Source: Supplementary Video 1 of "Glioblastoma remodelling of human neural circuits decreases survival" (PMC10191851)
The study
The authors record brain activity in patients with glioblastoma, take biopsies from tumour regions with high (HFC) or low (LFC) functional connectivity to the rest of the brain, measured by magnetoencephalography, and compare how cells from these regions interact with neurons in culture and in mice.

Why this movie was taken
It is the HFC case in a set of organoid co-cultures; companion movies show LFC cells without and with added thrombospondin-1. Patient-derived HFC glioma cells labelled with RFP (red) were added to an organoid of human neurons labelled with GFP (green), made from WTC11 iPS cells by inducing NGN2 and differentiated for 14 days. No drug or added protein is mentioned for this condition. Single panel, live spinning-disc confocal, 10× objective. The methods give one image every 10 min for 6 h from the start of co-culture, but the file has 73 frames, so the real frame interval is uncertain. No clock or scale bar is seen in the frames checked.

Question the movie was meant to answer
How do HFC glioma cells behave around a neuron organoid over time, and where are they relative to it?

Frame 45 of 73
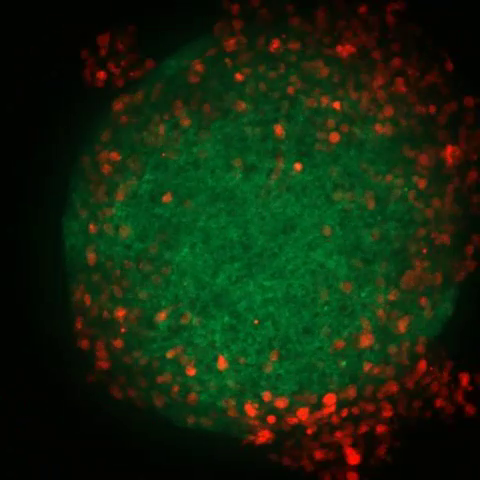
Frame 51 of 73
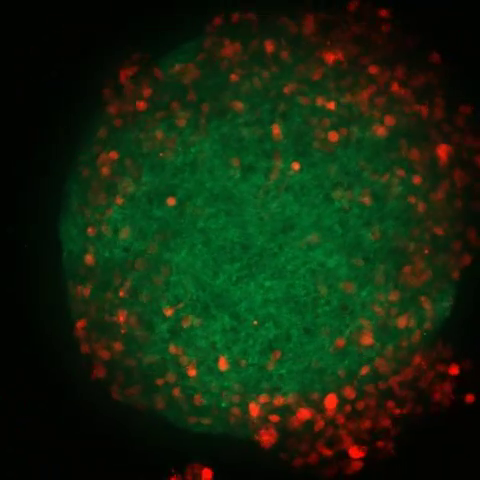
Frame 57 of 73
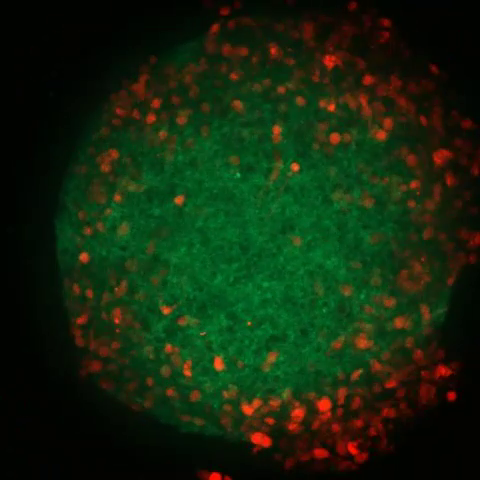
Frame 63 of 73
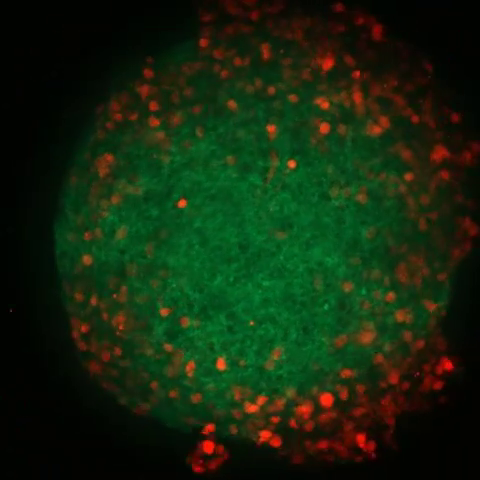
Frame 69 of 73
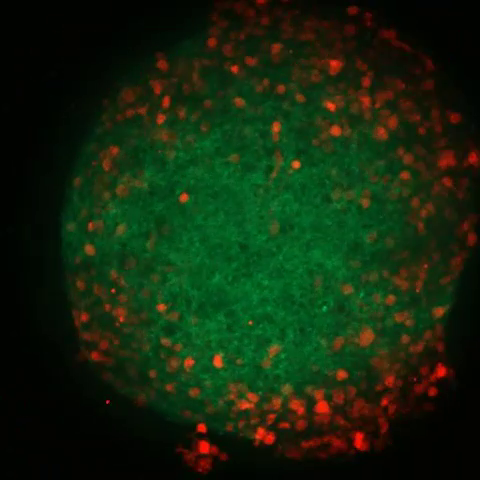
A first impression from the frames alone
A long-stationary glioma cell switches to stepwise travel across the neuronal core, then changes course near the centre. Seen: for more than half the movie this cell holds its place. It then dims, lengthens, steps and rounds up at least twice, while its neighbours and the tissue move much less. Its last step slants past the centre. Established: gliomas elsewhere show saltatory migration, with a leading process followed by the cell body. Inference: the delay could be the time needed to attach and rebuild the cytoskeleton after dissociation. The course change near the centre fits following neurites, or an inward cue that weakens there. A change of depth could produce the dimming but not easily the whole sideways path.

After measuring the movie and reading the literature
A tumour cell crosses neural tissue in bursts
One of 33 tracked glioma cells over the middle of a neuron organoid roamed near its starting place for about two-thirds of the movie and then crossed to the centre in a few sudden hops, a stop-and-go motion already known from human glioblastoma tissue.

Of 33 glioma cells tracked over the middle of the HFC organoid, one ended near its centre. I followed it in all 73 frames. For 47 frames it roamed a small area, covering about 73 px for 16 px of net gain, so it was not truly stationary. It then crossed the core nearly straight: 63 px travelled, 53 px gained, ending 12 px from the centroid. About two fifths of that path came in three one-frame hops of 8-9 px.

The hops are real. The green tissue around the cell moved half a pixel or less, an imposed 6 px shift was recovered as 5.8, and 27-29 other core cells moved a median of 1 px. Under a stricter test that excludes crowded spots, the cell made five clean hops. It was at least slightly elongated before all five, along the hop in four, but dimmer before only two. The clearest cycle is frames 51-52, where it stretches forward and then appears round at the front. It did not round up after its last large hop.

This does not extend to the other cells. Their clean hops follow the long axis in 5 of 13 cases, about chance. Repeated clean stepping after frame 10 was found in 2 of 33 HFC, 0 of 20 LFC and 0 of 35 LFC+TSP-1 cells. With one organoid each, no difference between conditions can be claimed.

The likely explanation is saltatory glioma migration by one cell. The nearest paper, PMC6301947, reports pause-and-burst motion in human glioblastoma slices, with rare fast cells passing still ones. PMC11887666 shows round-to-spindle movement in cerebral organoids. The source paper gives bulk integration and, in other assays, microtubes, but no single-cell tracks. Mechanism is untested: nothing marks the nucleus or cytoskeleton, and there is no depth information.

Why it started late and why it turned are unknown. The earlier roaming weakens an attachment delay. Green texture does not line up with its path, though single neurites are unresolved. Another feature deserves mention: a thin process from another glioma cell had reached the same area about 20 frames earlier, and the traveller stopped 11 px from that process's former end and turned its long axis. This is one event seen afterwards. The process end had faded before arrival, no lasting contact is visible, about 8% of the core lies as close to a process, and the organoid centre fits most of the approach better. I give it about 10%.

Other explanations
1) Drift, tissue flow or dropped frames: against it, local GFP shift at most about 0.5 px in the three largest steps, 27-29 neighbours at median 1.0 px, no whole-frame jump. About 2%. 
2) Different cells entering and leaving focus: against it, one spot in every frame and a stretched object bridging both places at 51. About 5%. A depth change or blur adding to the dimming from 63 (peak 92 to 66): about 50%, needs z-stacks that do not exist. 
3) Passive push: no neighbour nearby moves comparably. About 4%. 
4) Turn near the centre, all untested as causes: (a) neurite following, about 20%: GFP texture lies 57-75 degrees from 5 of 6 step segments and 27 degrees from 1, but single neurites are unresolved; (b) inward cue that weakens at the centre, about 30%: headings in 52-61 are nearer the centroid (9-10 degrees) than the process end (14-20), and the cell ends 12 px from the centroid; (c) meeting a glioma process, about 10%; (d) random turn, about 40%.

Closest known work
Nearest: PMC6301947 (opened). Human glioblastoma slices, frames every 11 min: cells pause, probe with filopodia, then move in bursts, called saltatory and said to be described before; fast, directed cells pass stationary ones. Same: stop-and-go motion in a rare fast cell. Left as new: only the setting (iPS-neuron organoid), the late onset in one cell, and the stop beside another cell's earlier process end. 
PMC11887666 (opened): patient glioblastoma in cerebral organoids; live single cells change from round to spindle; microtube-like processes join cells. Differs: passages read describe no late onset, hops, or stop at a process end. 
PMC6503361 (opened): glioma stem cells in brain slices move along axon bundles, with to-and-fro motion. Differs: tracts and days. 
PMC9723066 (opened): review of locomotion, branching migration, translocation and microtube scanning. 
PMC6818150, PMC10061278 (opened by keyword): nothing matching on stepping; the PMC6818150 abstract says cells do not follow white matter tracts. 
PMC13728213 (abstract opening only): phenotype switching in slices; overlap unknown.

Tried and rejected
Drift, dropped frames, mesh flow: rejected for the three largest steps. 
Focus swap: rejected for the path. 
General rule 'dimming and stretching precede steps': not found. A check, step frame against base: relative peak 0.93 (se 0.03) against 1.01 HFC, 1.10 against 1.02 LFC, 0.97 against 0.99 LFC+TSP-1; aspect 1.54/1.51, 1.43/1.50, 1.57/1.53. Clean steps: dim before in 7 of 20, 1 of 4, 1 of 4. 
General rule 'steps follow the long axis': withdrawn. A check gave median angles of 20, 10, 23 degrees, but touching cells can create this by link swaps. With clean steps, cells other than this one score 5 of 13 within 30 degrees, about chance (one third). 
My earlier statement that hop rates are similar in all three movies: withdrawn. All links gave 2.5, 2.0, 2.7% of steps (at least 5 px); clean steps gave 20 of 1,442, 4 of 698 and 4 of 947 isolated cell-frames, half of the HFC ones in the first 10 frames (settling) and 5 of 20 from this cell. Neither hand-viewed companion track is a clean match: their large steps come at frames 1-11, in settling or in contact with a neighbour. 
GFP guidance: no alignment, resolution too low to exclude. 
Physical scale about 1.6 µm/px, estimated from Fig. 2f, not relied on. Frame time uncertain (5 min if 6 h; 12 h in all if 10 min).

